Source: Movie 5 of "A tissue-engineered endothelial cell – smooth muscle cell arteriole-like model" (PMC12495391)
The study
The authors build a perfusable vessel about 150 µm in diameter in a collagen I gel by seeding human brain vascular smooth muscle cells, then human umbilical vein endothelial cells (HUVECs), into a channel, and test its barrier, mechanical and inflammatory behaviour.

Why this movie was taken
It belongs to a set of eight filming the vessel under sinusoidal flow (1 Hz, mean wall shear stress 20 dyne/cm²) at peak-to-peak amplitudes of 5 to 20 dyne/cm², in uncrosslinked or genipin-crosslinked (stiffer) collagen. From the file order this is probably the crosslinked gel at 5 dyne/cm² (or 10); the file carries no descriptive caption, so gel and amplitude are not certain. Single phase-contrast view of the mid-plane, 10× objective, no fluorescent marker shown. The horizontal band is the vessel; collagen gel lies above and below. 10 frames per second, about 10 s; the clock runs 00:00 to 00:10. Coloured grid lines are overlaid; a small label on one grid interval appears to read 100 µm.

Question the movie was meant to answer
Does the vessel diameter change during pulsatile flow, and if so by how much and with what timing?

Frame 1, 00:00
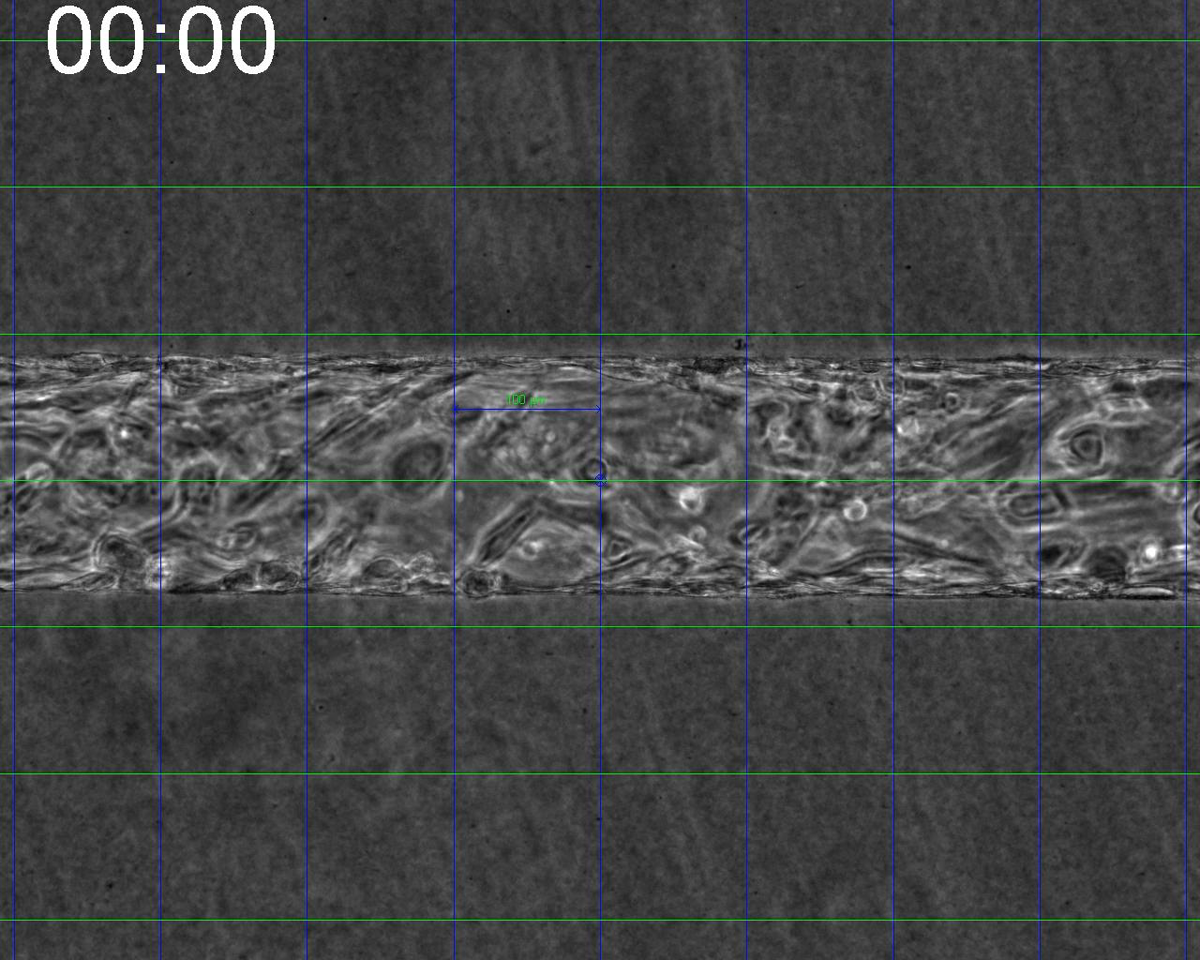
This vessel is a two-layered arteriole mimic: HUVECs should line the lumen, brain vascular smooth muscle cells should lie just outside them, and collagen I gel takes the place of the surrounding tissue. In a living arteriole, the endothelium senses shear and signals to smooth muscle, which sets diameter by actomyosin contraction. That active tone usually takes seconds to minutes to change, so any diameter cycle at 1 Hz would mostly be passive: each pressure pulse loads the wall, and cells and gel stretch and recoil together. The stiffer the collagen (genipin links its amine groups), the smaller that strain should be, and at the probable low amplitude it may be very slight.

At the start, the cells form a continuous covering about 165 µm across, taking the labelled grid interval as 100 µm. Thin, flattened cells line both edges in profile, while spread and elongated cells, many lying obliquely, cover the wall seen face-on. Phase contrast cannot assign them to either cell type. A few rounded, bright cells are probably loosely attached or dying. The edges are nearly straight and parallel, without local constriction, and no cells have visibly invaded the gel. One frame cannot show where the vessel is in its pulse cycle.

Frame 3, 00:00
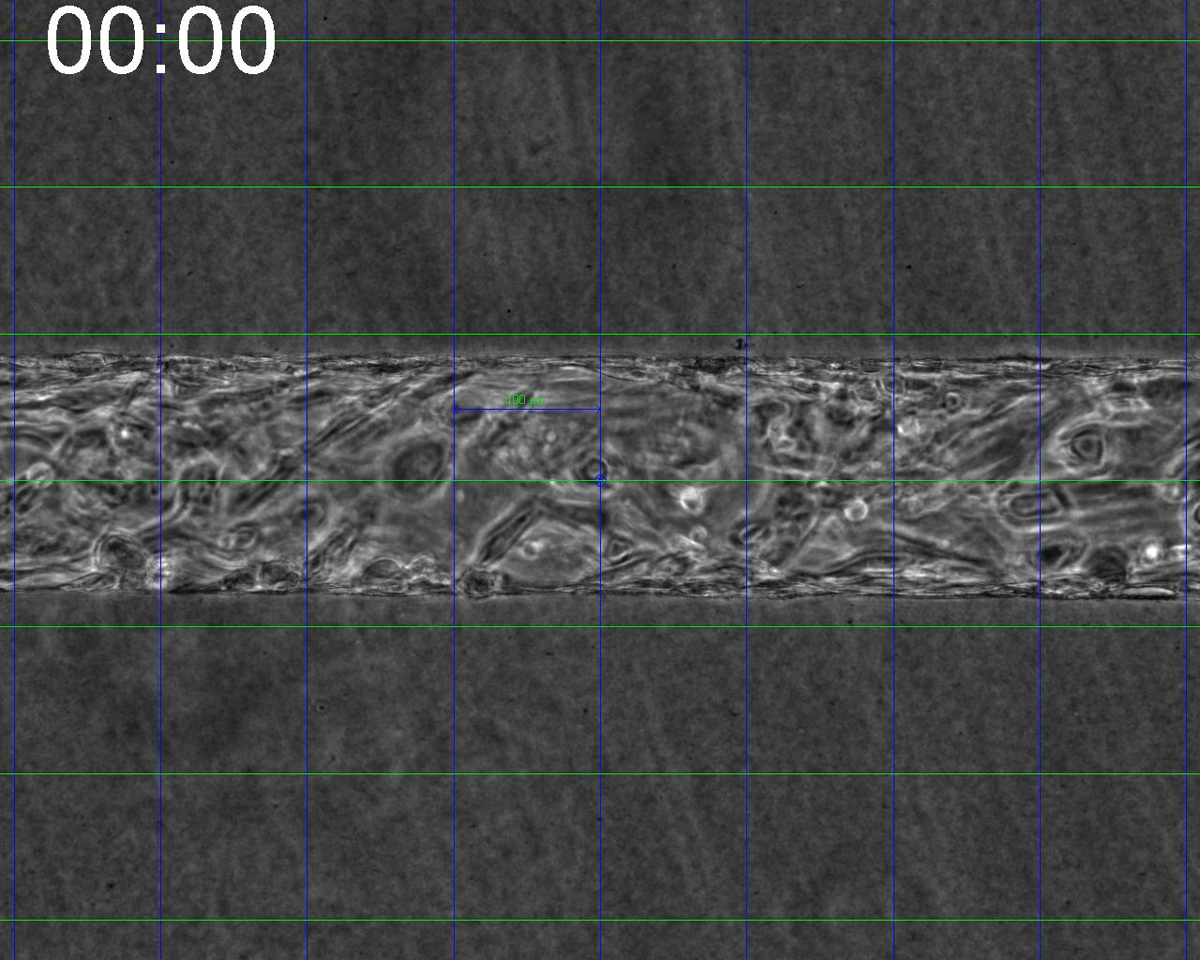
The vessel is widening, but by very little: its two walls move apart by about 0.3 µm over 0.2 s, less than 0.2% of the diameter. The opposite motion of the two walls shows a true distension rather than a sideways shift, and the collagen just outside moves outward with them. This is what a passive wall would do as pressure rises, with cells and gel stretched together. Active smooth muscle tone would not be expected to change this fast.

The cells also slide together along the vessel axis by about 0.4-0.5 µm, and the gel follows, so the pulse moves the construct lengthwise as well as radially. The rounded cells ride with their neighbours and stay attached, so if they face the flow, they are held firmly enough to resist it for this brief time. The flow itself is not visible, since no drifting particles mark it.

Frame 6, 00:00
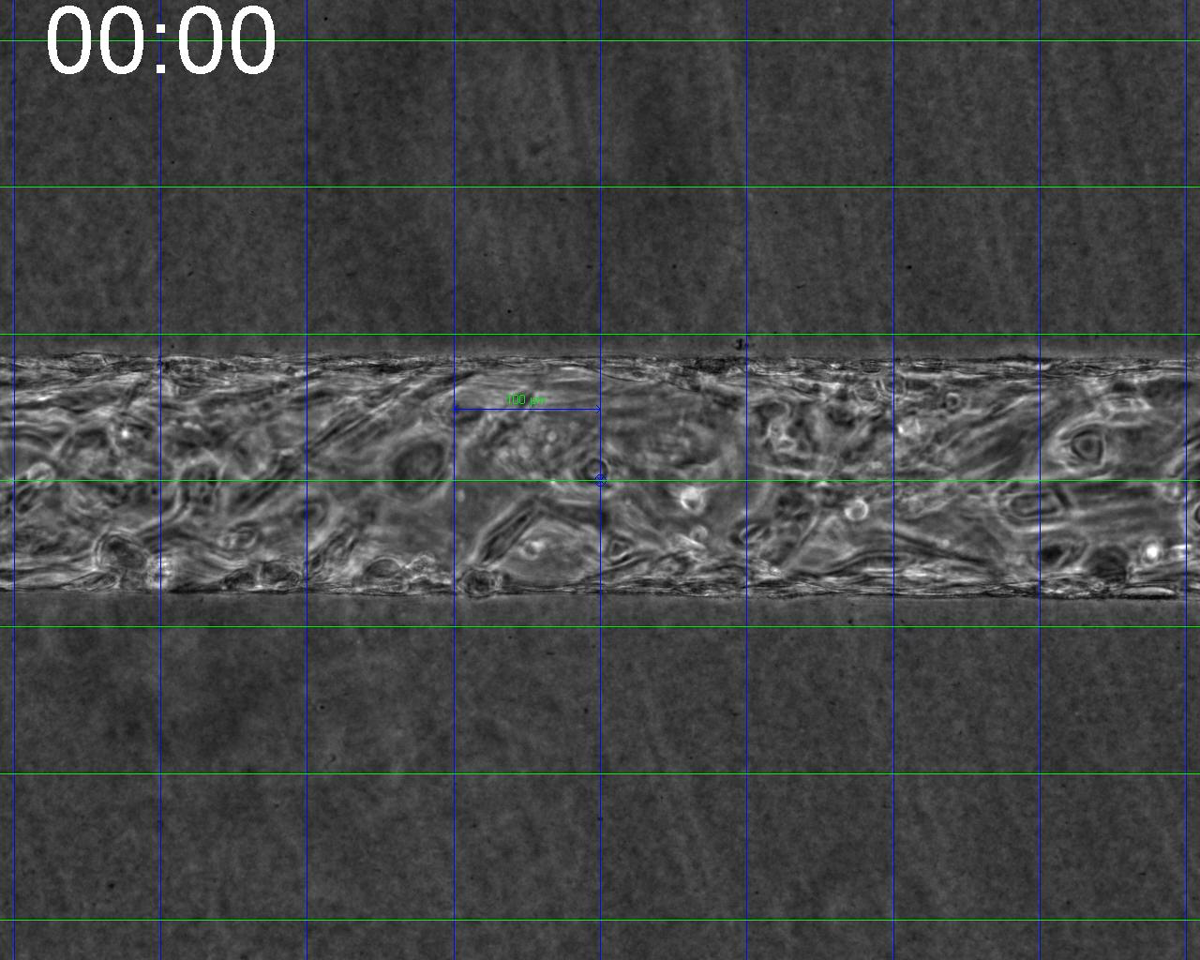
The vessel passes its widest point and recoils: the walls come together by about 0.5 µm over 0.3 s, and the adjoining collagen moves back inward with them. The fall follows the rise almost at once, as expected of an elastic wall and gel unloading while pressure drops. Cell shapes do not visibly change, because a strain of about 0.3% is far too small to alter an outline.

The axial motion is out of step with the radial one. The cells reach one end of their lengthwise travel about 0.2 s after the vessel was widest, close to a quarter of a cycle. Both motions probably come from the same pump stroke, but pressure distends the wall while an axial push displaces it lengthwise, and without a flow or pressure record neither can be timed against the flow.

For an elastic, incompressible surround, a pressure swing of about 60 Pa (my estimate for 5 dyne/cm² peak to peak, halfway along a 1 cm channel) would widen a gel of a few hundred pascals' shear modulus by about 10%. The much smaller strain favours a stiffer, probably genipin-crosslinked matrix, or a pulse damped before it reaches this segment.

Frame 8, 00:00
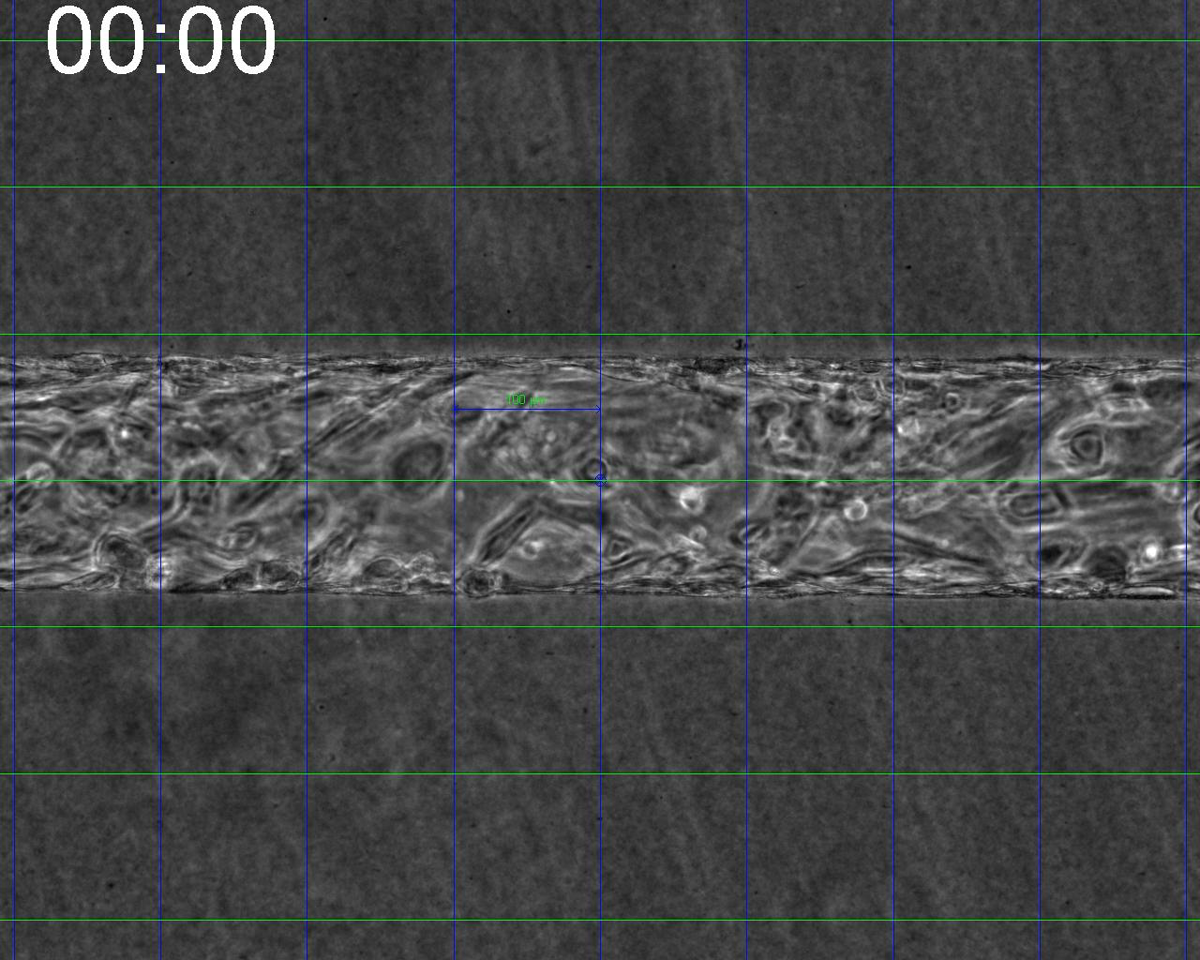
The vessel narrows a further 0.2 µm and reaches its minimum, about half a second after it was widest. The swing from widest to narrowest is about 0.7 µm, or 0.45% of the diameter, and the cells have already turned back along the axis. A rise and a fall each taking about half a second fit a sinusoidal 1 Hz pressure load on a wall that follows it without obvious delay.

If the full 60 Pa I assumed reached this segment, so small a strain would need a surrounding shear modulus of roughly 6 kPa. Genipin can bring collagen gels to a Young's modulus of about 3-12 kPa at 0.5-10 mM [PMC9957210], equivalent to a shear modulus of about 1-4 kPa. Stiffness may therefore be only part of the answer. The local pressure swing is probably also smaller, for example because this segment lies near the outlet or tubing compliance damps the pulse. The cells' own contribution cannot be separated here.

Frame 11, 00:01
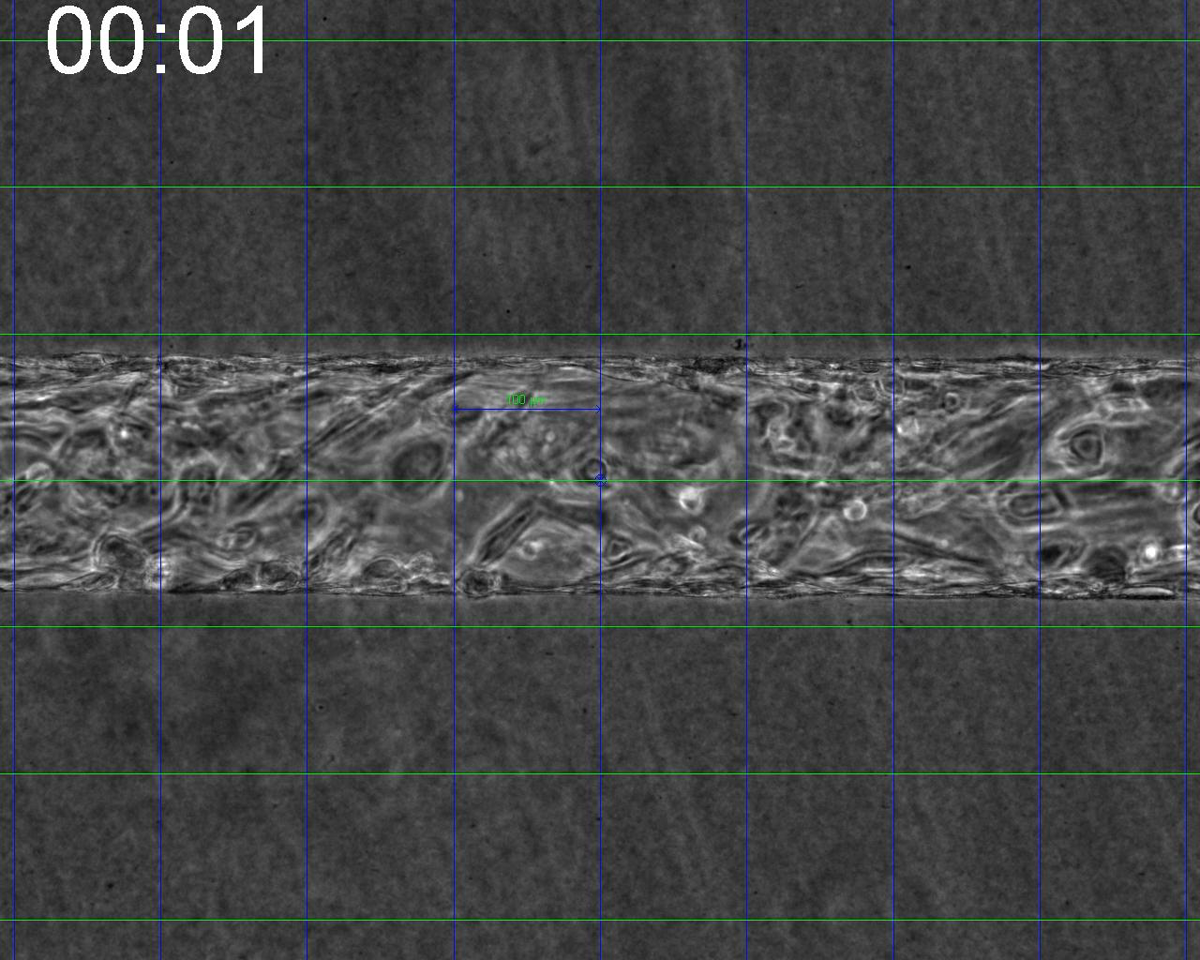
The vessel starts to distend again, the walls moving apart by about 0.4 µm over 0.3 s, and so completes its first full cycle: its diameter is back within 0.1 µm of the start after one second. The wall therefore follows the 1 Hz drive with a swing of about 0.7-0.8 µm, and the adjoining collagen moves out and in with it. The return to the same diameter shows that the load is carried elastically, with no detectable residual stretch after one cycle.

If the flow is oscillating as described, these cells feel a changing shear stress together with a circumferential stretch of only about 0.5%. In other vascular cell studies, stretch-sensing experiments commonly use several percent or more, so this is a weak mechanical signal. The smooth muscle shows no net contraction or relaxation, though one second is too short to rule out slower changes.

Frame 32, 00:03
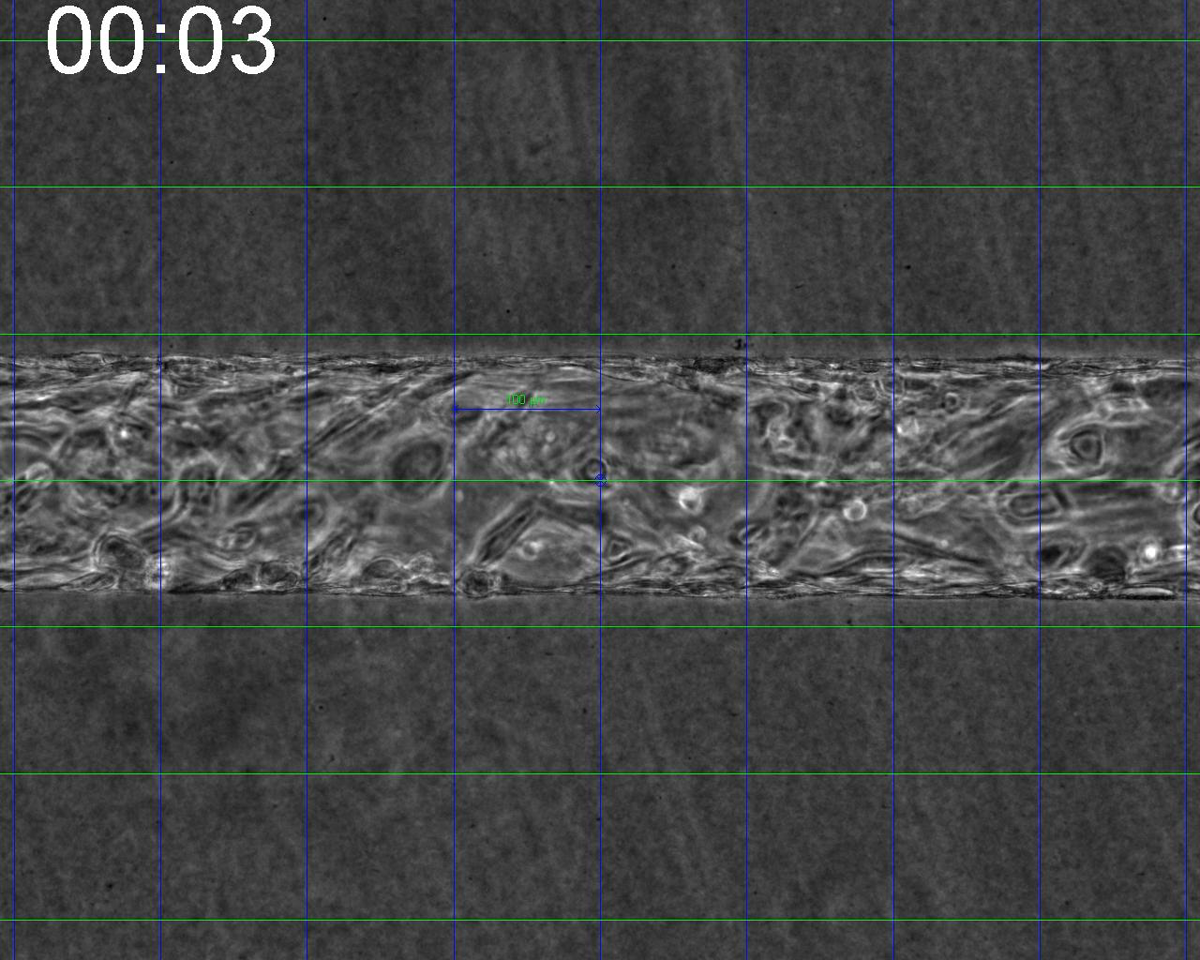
The vessel pulses through two more 1 Hz cycles and is close to its widest again at the end of the interval. Each cycle swings the diameter by about 0.8 µm, and its average stays within about 0.05 µm of the first cycle. The walls, the cells between them and the nearby gel all repeat the same small path, so the response is steady and elastic, with no detectable creep in the collagen over about 3 s. The smooth muscle shows no net change in tone, though slower changes remain possible.

The gel keeps moving well away from the wall: collagen more than 200 µm from the axis shifts outward and back in phase with it. The vessel therefore loads a broad region of matrix, as expected when thin cell layers are backed by a continuous gel.

The rounded cells ride with the wall and stay attached. If they face the lumen at the stated 20 dyne/cm², a 10 µm cell would feel a drag of about 1-2 nN, so they are probably anchored rather than merely resting there.

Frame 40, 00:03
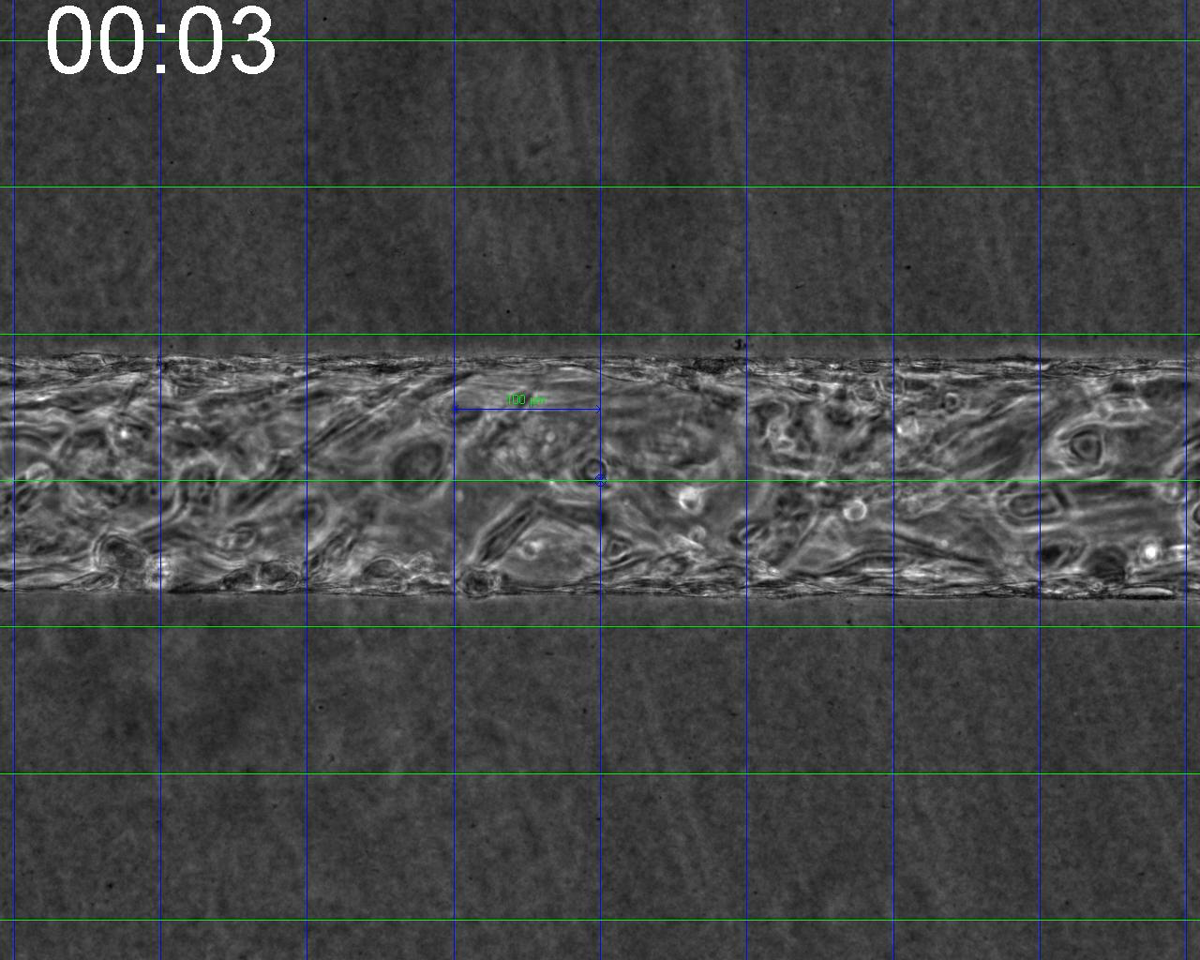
The vessel passes its maximum and recoils through most of another cycle, and begins to widen again. The recoil is slightly shallower than before, about 0.7 µm, and the average diameter over this cycle is about 0.1 µm larger than in the previous one. That is too small and brief to read as a change in muscle tone, since the whole construct, gel included, has also shifted by about 0.2 µm along the axis. A small irregularity in the pump or mount is the simpler cause. No cell rounds up or detaches.

The cells rock along the vessel axis as well, by about 0.9 µm each cycle, with the gel doing nearly the same. Drag from the probable small shear swing should move a kilopascal gel by well under 0.1 µm, so shear alone cannot explain it. An axial push from the pressure pulse or its tubing is more likely.

